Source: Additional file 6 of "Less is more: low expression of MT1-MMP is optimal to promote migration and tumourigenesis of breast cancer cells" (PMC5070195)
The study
The authors made human MCF-7 breast cancer cell lines that stably overexpress different amounts of MT1-MMP, a membrane-bound protease able to cut extracellular matrix, and compared their matrix degradation, migration, viability and behaviour in 3D culture and chicken embryos.

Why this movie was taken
It is one of four matching movies (parental MCF-7 and lines C1, C2 and C3, with high, medium and low MT1-MMP expression). This one shows C3, the low-expressing line, in the control condition (0.1 % DMSO). Cells carry zsGreen, which fills the cytoplasm (green), and sit on a coverslip coated with Alexa594-labelled gelatin (red); local loss of red under cells is the readout for gelatin degradation. Single panel, widefield fluorescence, 10× magnification, one frame every 10 min for about 20 h; printed clock in hours:minutes. Scale bar 100 µm.

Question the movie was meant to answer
How do cells of this line move over the gelatin during the recording, and do they degrade the gelatin beneath them?

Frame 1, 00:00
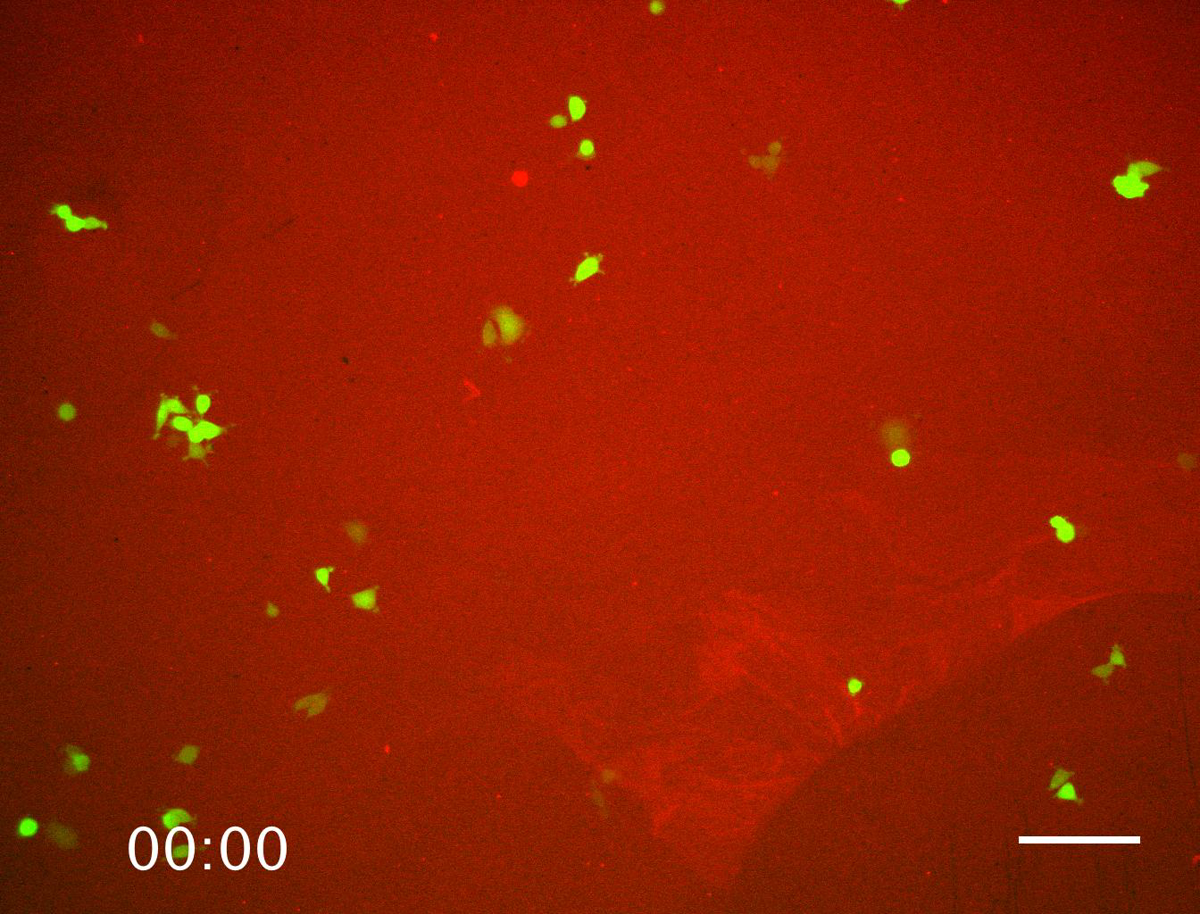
These MCF-7 breast cancer cells are epithelial cells that normally hold together through E-cadherin junctions and move little, and they are known to make almost no MT1-MMP of their own. Line C3 adds a low dose of this protease, which sits in the plasma membrane with its catalytic domain facing outward. It can therefore cut gelatin (denatured collagen) only where the cell surface touches it, or indirectly by activating secreted proMMP-2 if any is present. Cutting would release labelled fragments and leave a dark patch or track, so one recording tests both crawling and proteolysis, here with only the DMSO vehicle.

At the start, the cells are attached but sparse, as singles, pairs and a few small clusters. Some are still round, about 15 µm across, and probably newly settled or weakly adherent; others have begun spreading, with short pointed protrusions, clearest around the cluster of about six cells. zsGreen varies widely between cells, which probably reflects unequal reporter expression and cell thickness, and does not report MT1-MMP level.

The gelatin is essentially continuous beneath and around the cells, with no clear cell-shaped holes. The wrinkled zone and the large, smooth-edged dimmer areas are much bigger than any cell and already present, so they are probably coating defects, not digestion.

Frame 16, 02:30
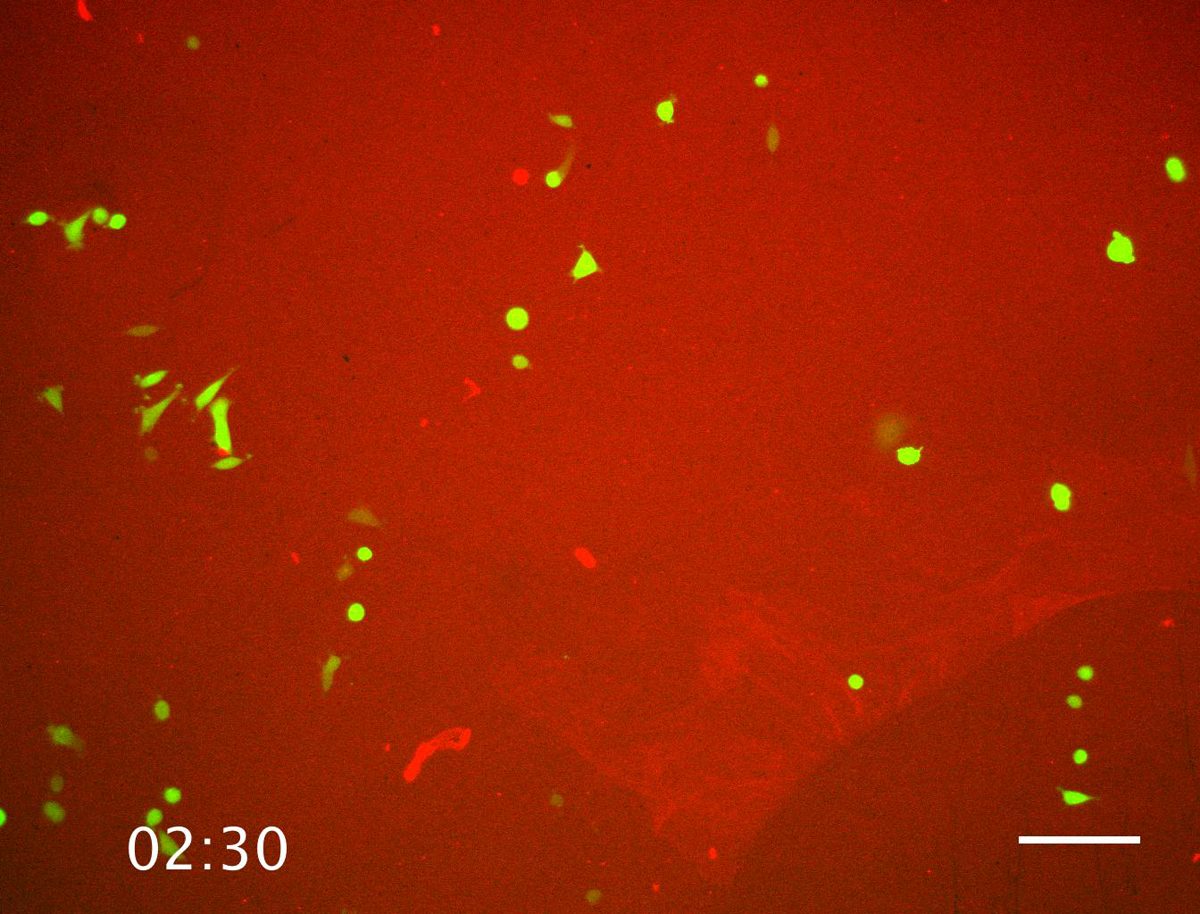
The C3 cells are dispersing and crawling as individuals, and most of their cell-cell contacts are weak or short-lived. The cluster of about six opened into a ring within the first 20-50 minutes, then its cells lengthened and separated. One cell near the top travelled about 75 µm in 2.5 h, roughly 30 µm/h. Protrusion followed by rear retraction, driven by actin and myosin, would explain the pointed ends and elongated bodies. Parental MCF-7 clusters in the matching control movie also loosen and disperse within about two hours, so added MT1-MMP is not needed for this scattering. One contact holds: in the upper right corner, dim spread material rounded into a touching pair by 00:20 that still turns as one unit at 02:30.

Shape is reversible: two spread cells below the cluster had become compact spheres by 02:30, and a broad, domed cell above the centre drew into a sharp sphere about 20 µm wide between 02:10 and 02:20. Rounding can reflect detachment, contraction between steps, or mitosis, which zsGreen cannot distinguish until a cell divides.

The gelatin stays continuous in the places cells have vacated, with no visible dark tracks, so movement here does not require detectable digestion. The bright ribbon that appeared abruptly is probably drifting debris.

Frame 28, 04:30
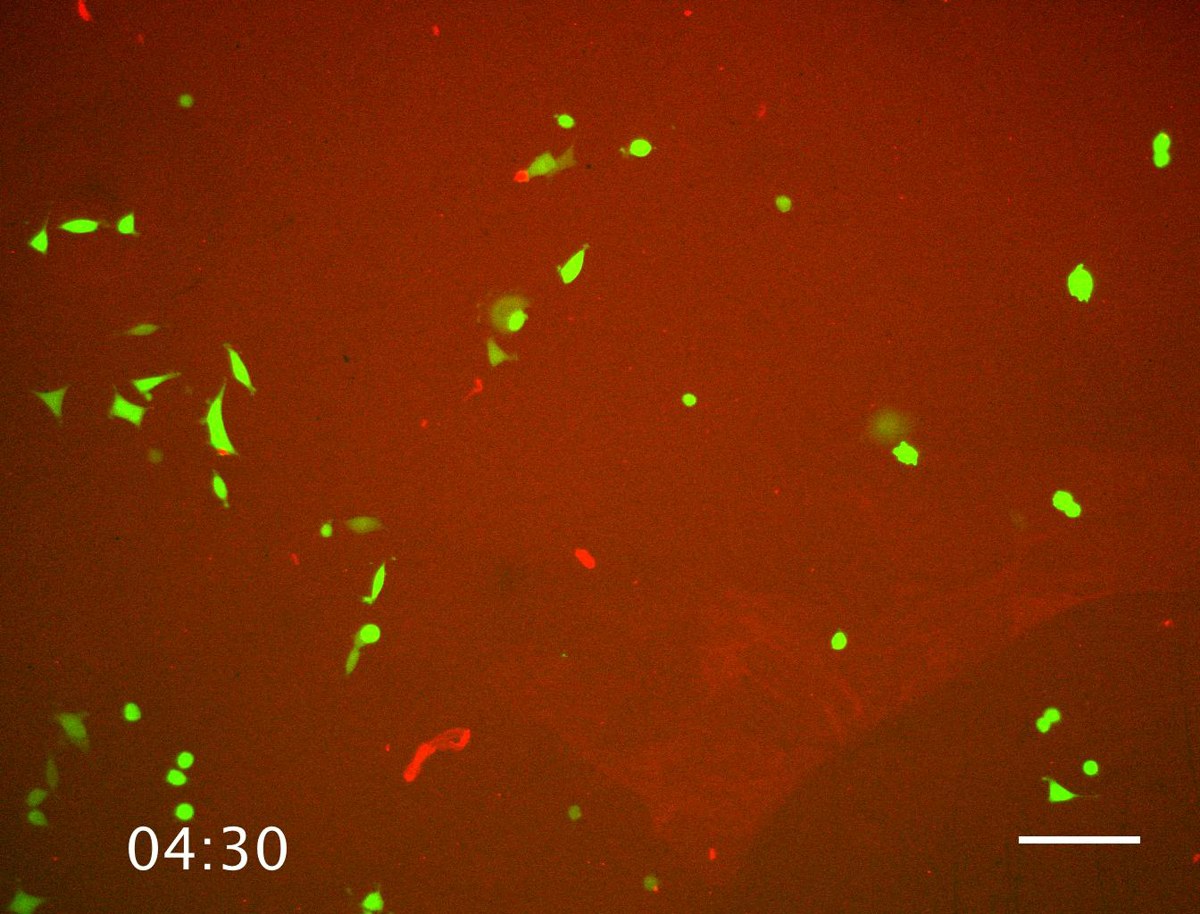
Mitosis is under way in this C3 population, while other cells switch between a round, weakly attached state and an adherent, crawling one. The sphere above the centre became two touching bodies at 03:00. By 03:30 one body had flattened into a ragged, dim sheet about 35 µm wide while the other stayed bright and round against it, as expected if daughters rebuild integrin adhesions at different rates. A dim round cell in the lower-left group probably divided too, giving two smaller spheres by 03:10. In contrast, one of the two spheres below the cluster put out processes by 02:50 and was a spindle by 04:30 without dividing, so its rounding was probably brief loss of adhesion. At the cluster's base, a cell detached, rounded and elongated again.

Not every displacement is crawling. A round cell near the top moved about 270 µm in 2 h, roughly 170 µm of it in the last 40 min, and a round cell leaving the cluster went similarly fast in a similar direction. Such speeds suggest loose cells carried by medium flow, so net displacement alone overstates motility.

No dark tracks mark the vacated sites. The dimming of gelatin from about 04:20 spans cell-free areas too, so it is not pericellular digestion.

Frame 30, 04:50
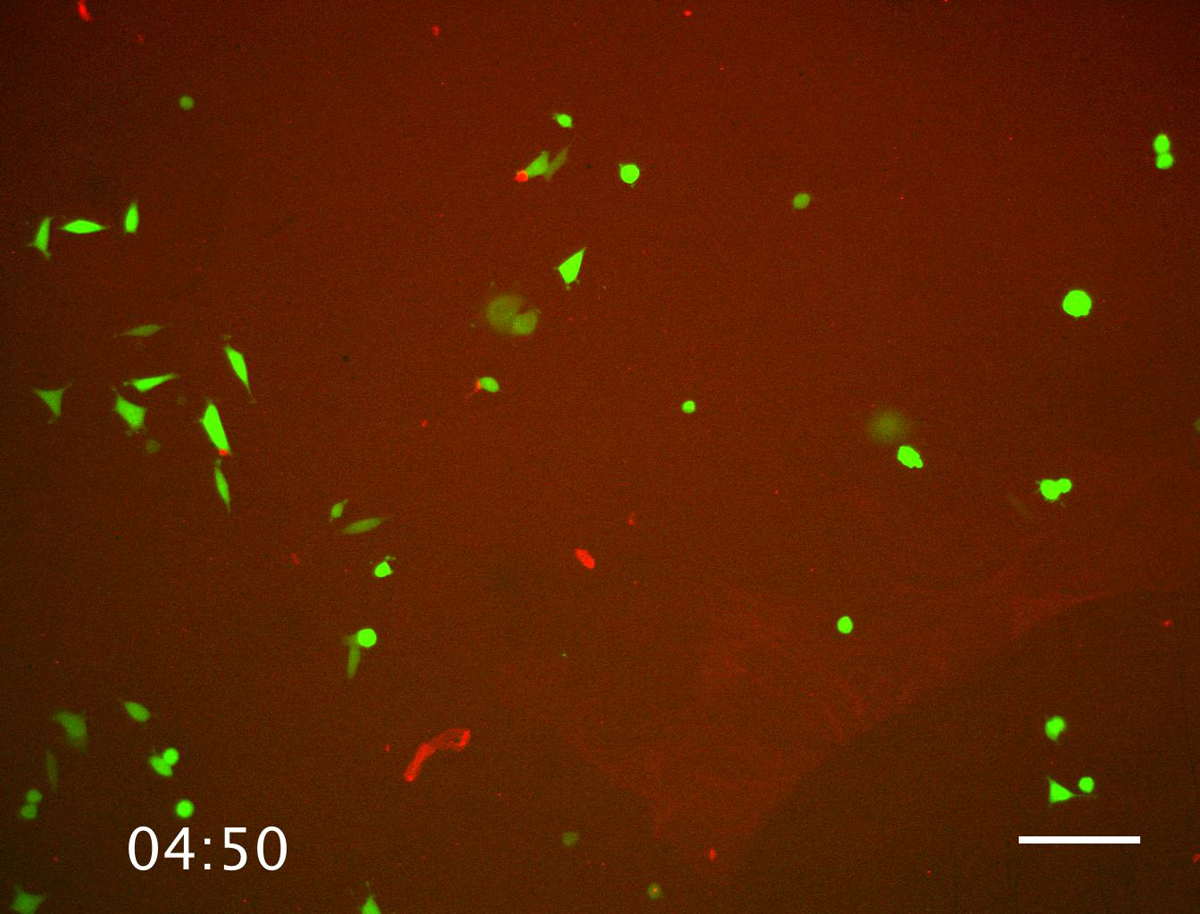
The C3 cells are running through protrusion-retraction cycles within tens of minutes, which suggests quick turnover of their adhesions. The long cell beside the former cluster has pulled in its upper end while its lower tip barely moved, shortening from about 60 to 45 µm. A spindle lower down collapsed into a ball, mostly in the last 10 min, while two nearby round cells extended into spindles. Probably actomyosin contraction detaches one end, and new actin-driven protrusion re-elongates the cell. The bright daughter resting on the thin sheet has now flattened as well, so both products of that division have regained adhesion. The triangular cell below them narrowed, then moved about 25 µm onto a gelatin fragment or debris particle, though this single contact does not show attraction.

The large ragged cell at the far right became a smooth sphere about 23 µm wide. Mitotic rounding is plausible, but only division would confirm it.

The gelatin continues to dim field-wide, including far from cells, and vacated sites show no holes, so I still see no pericellular degradation.

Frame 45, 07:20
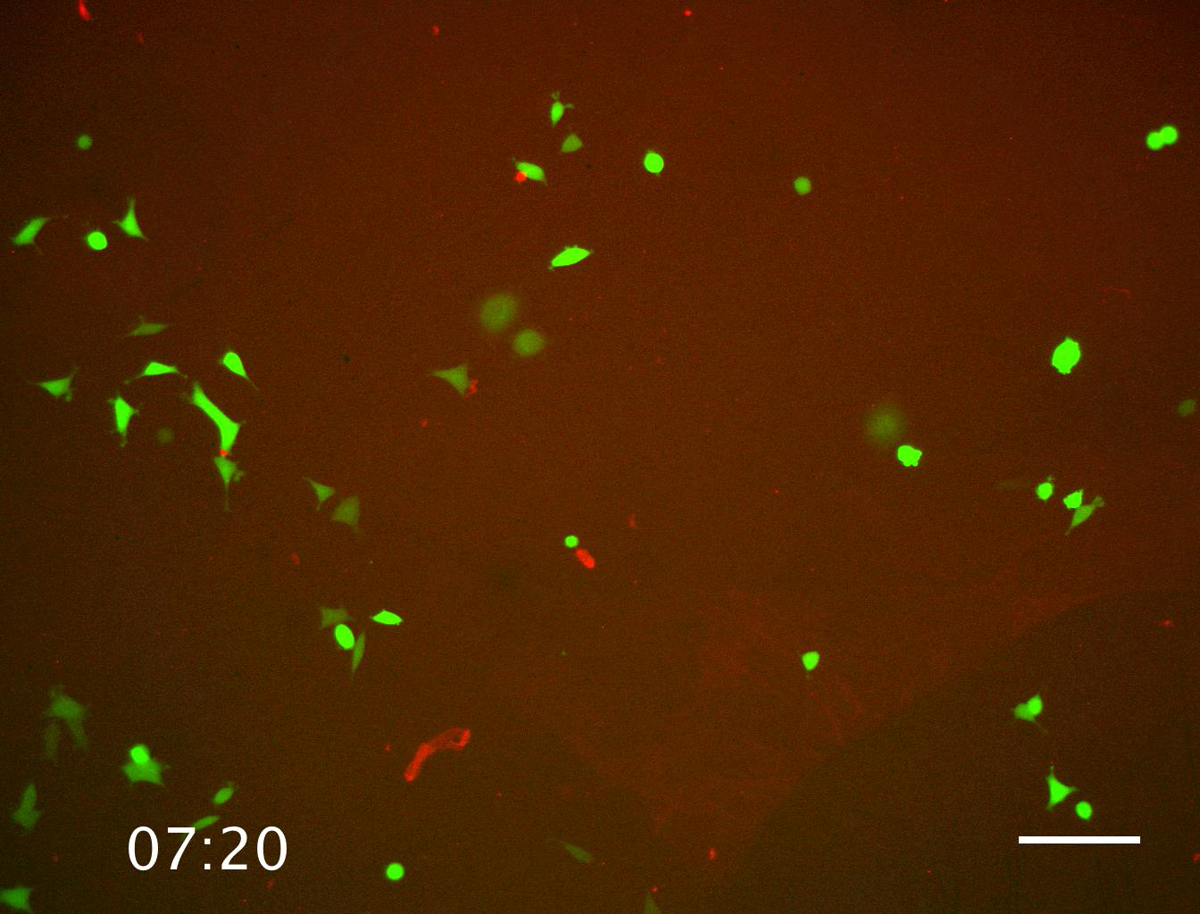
The C3 cells continue cycling between adhesion, contraction and re-spreading, and some are dividing. In the lower-left group a bright sphere became two small bodies at 05:10, which spread again by 05:40 and were separate crawling cells by 06:50, as expected of daughters restoring their adhesions. The large sphere at the far right regained ragged protrusions by 05:20 and moved roughly 45 µm as one body, so mitotic rounding now looks unlikely there. The long cell beside the former cluster re-extended its upper end to about 65 µm while its lower tip held, completing the cycle begun by contraction, probably by new actin-driven protrusion from a retained anchor. The triangular cell passed over its gelatin fragment and left it at its rear, which argues against stable capture.

The compact group at the right opened into three cells by 07:00; three bright bodies were already distinct there in the first two hours, so no division is needed to explain them. The upper-right pair is still joined. A small round cell near the centre travelled about 150 µm in just over 2 h without elongating, so drift or rolling is more likely than crawling.

The gelatin signal fell by nearly half across the field between about 04:20 and 05:10 and now fluctuates around that lower level, probably a change in illumination or exposure. Vacated sites remain intact, with no detectable digestion.

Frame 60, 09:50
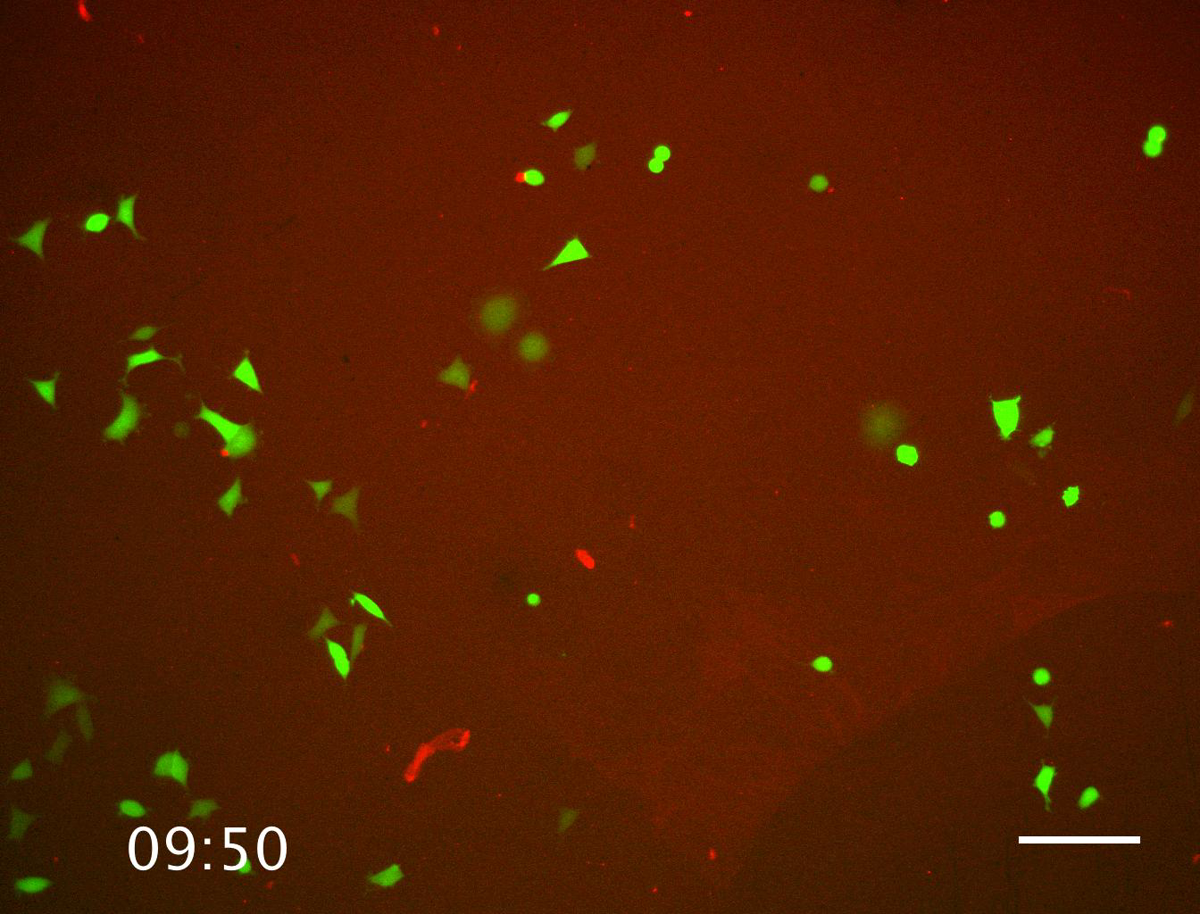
C3 cells keep dividing while others crawl. The round cell near the top stayed about 18 µm wide until at least 09:20, and at 09:40 became two touching spheres of about 14 µm each. Their combined volume roughly matches the parent's, so mitosis and cytokinesis fit better than a chance meeting. A single round cell at the lower edge became a doublet at 07:30, and the sphere below the former cluster did so at 08:50; both pairs then re-spread, probably as daughters restored their adhesions, although the two bodies are no longer easy to separate. The latter sphere had been mostly round since about 02:20, far longer than ordinary mitosis, so it was probably weakly attached well before it divided. In the upper-right pair, one member was replaced by two smaller bodies at 08:10, so it probably divided while still joined to its partner.

The large cell at the right travelled about 70 µm, briefly rounding at 09:00 before putting out pointed corners again. A neighbour stretched thinly to about 55 µm, then contracted by 09:50, as expected when an adhesion releases under actomyosin tension.

The gelatin shows no cell-shaped tracks behind these movers. The faint dark spot near the small central round cell was there before that cell came close, so I would not credit it with digestion.

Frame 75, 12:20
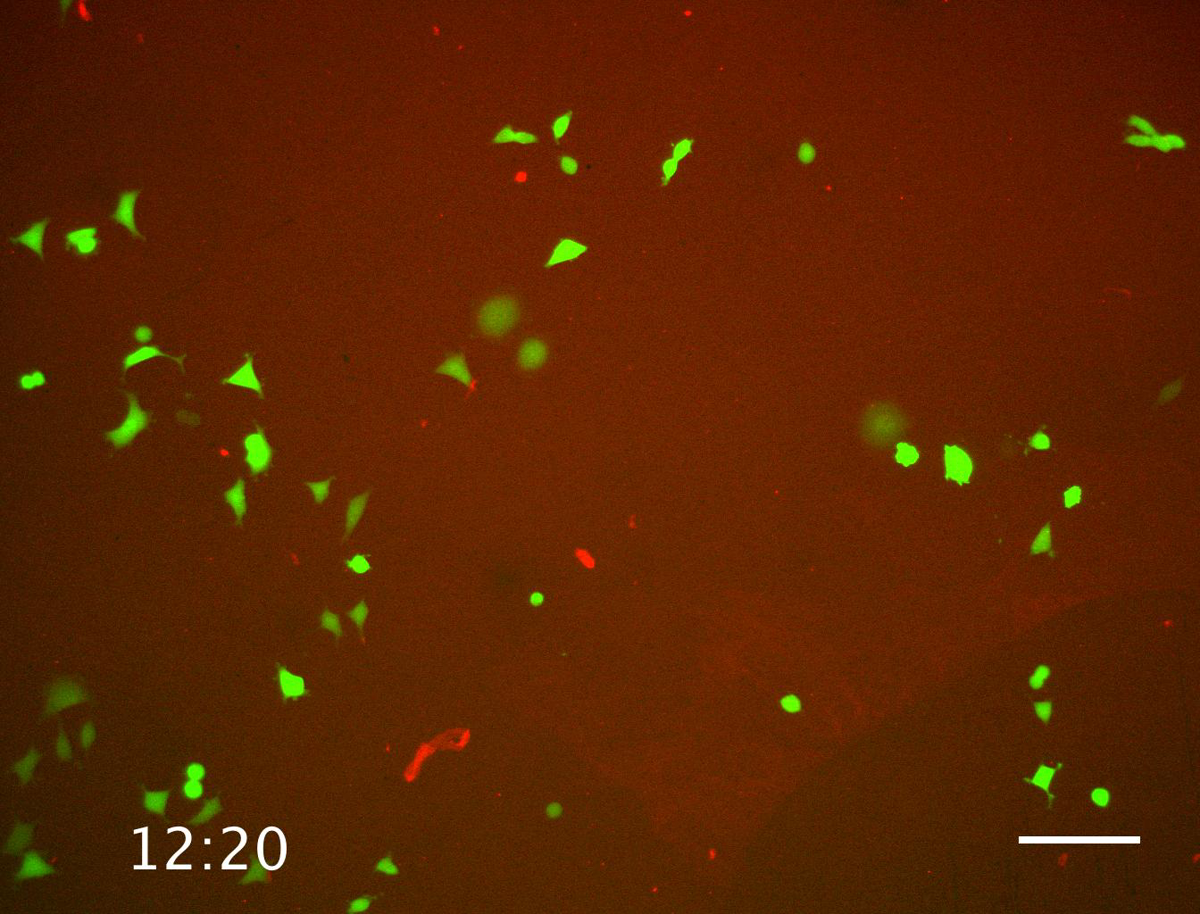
The C3 population keeps proliferating as it crawls, so the DMSO vehicle does not prevent division. The spread cell at the far left rounded up by 11:50 and was a pair of equal spheres by 12:20, as expected when a cell loosens its adhesions for mitosis and then completes cytokinesis. Four other cells also became doublets: the one touching the debris near the top at 10:30, one in the upper-left trio at 10:50, a very dim one beside the former cluster by 11:50, and one at the lower right at 12:00.

Daughters regain adhesion at different rates. The debris-side pair had elongated and moved about 35 µm off the particle, and the earlier top doublet is now two spindles joined end to end. The upper-left doublet merged into one outline by 11:10 and shows two bodies again only at 12:20, probably because the daughters lay on top of each other. The upper-right group, a tight clump at 10:00, is now spreading outward as joined, elongated cells. The lower-left pair is harder to read, since two cells were already overlapping there.

Rounding without division also continues: the large cell at the right became spherical around 11:00, then regained its ragged edge, ending about 55 µm away.

Vacated gelatin remains intact, so neither migration nor division has left visible digestion.

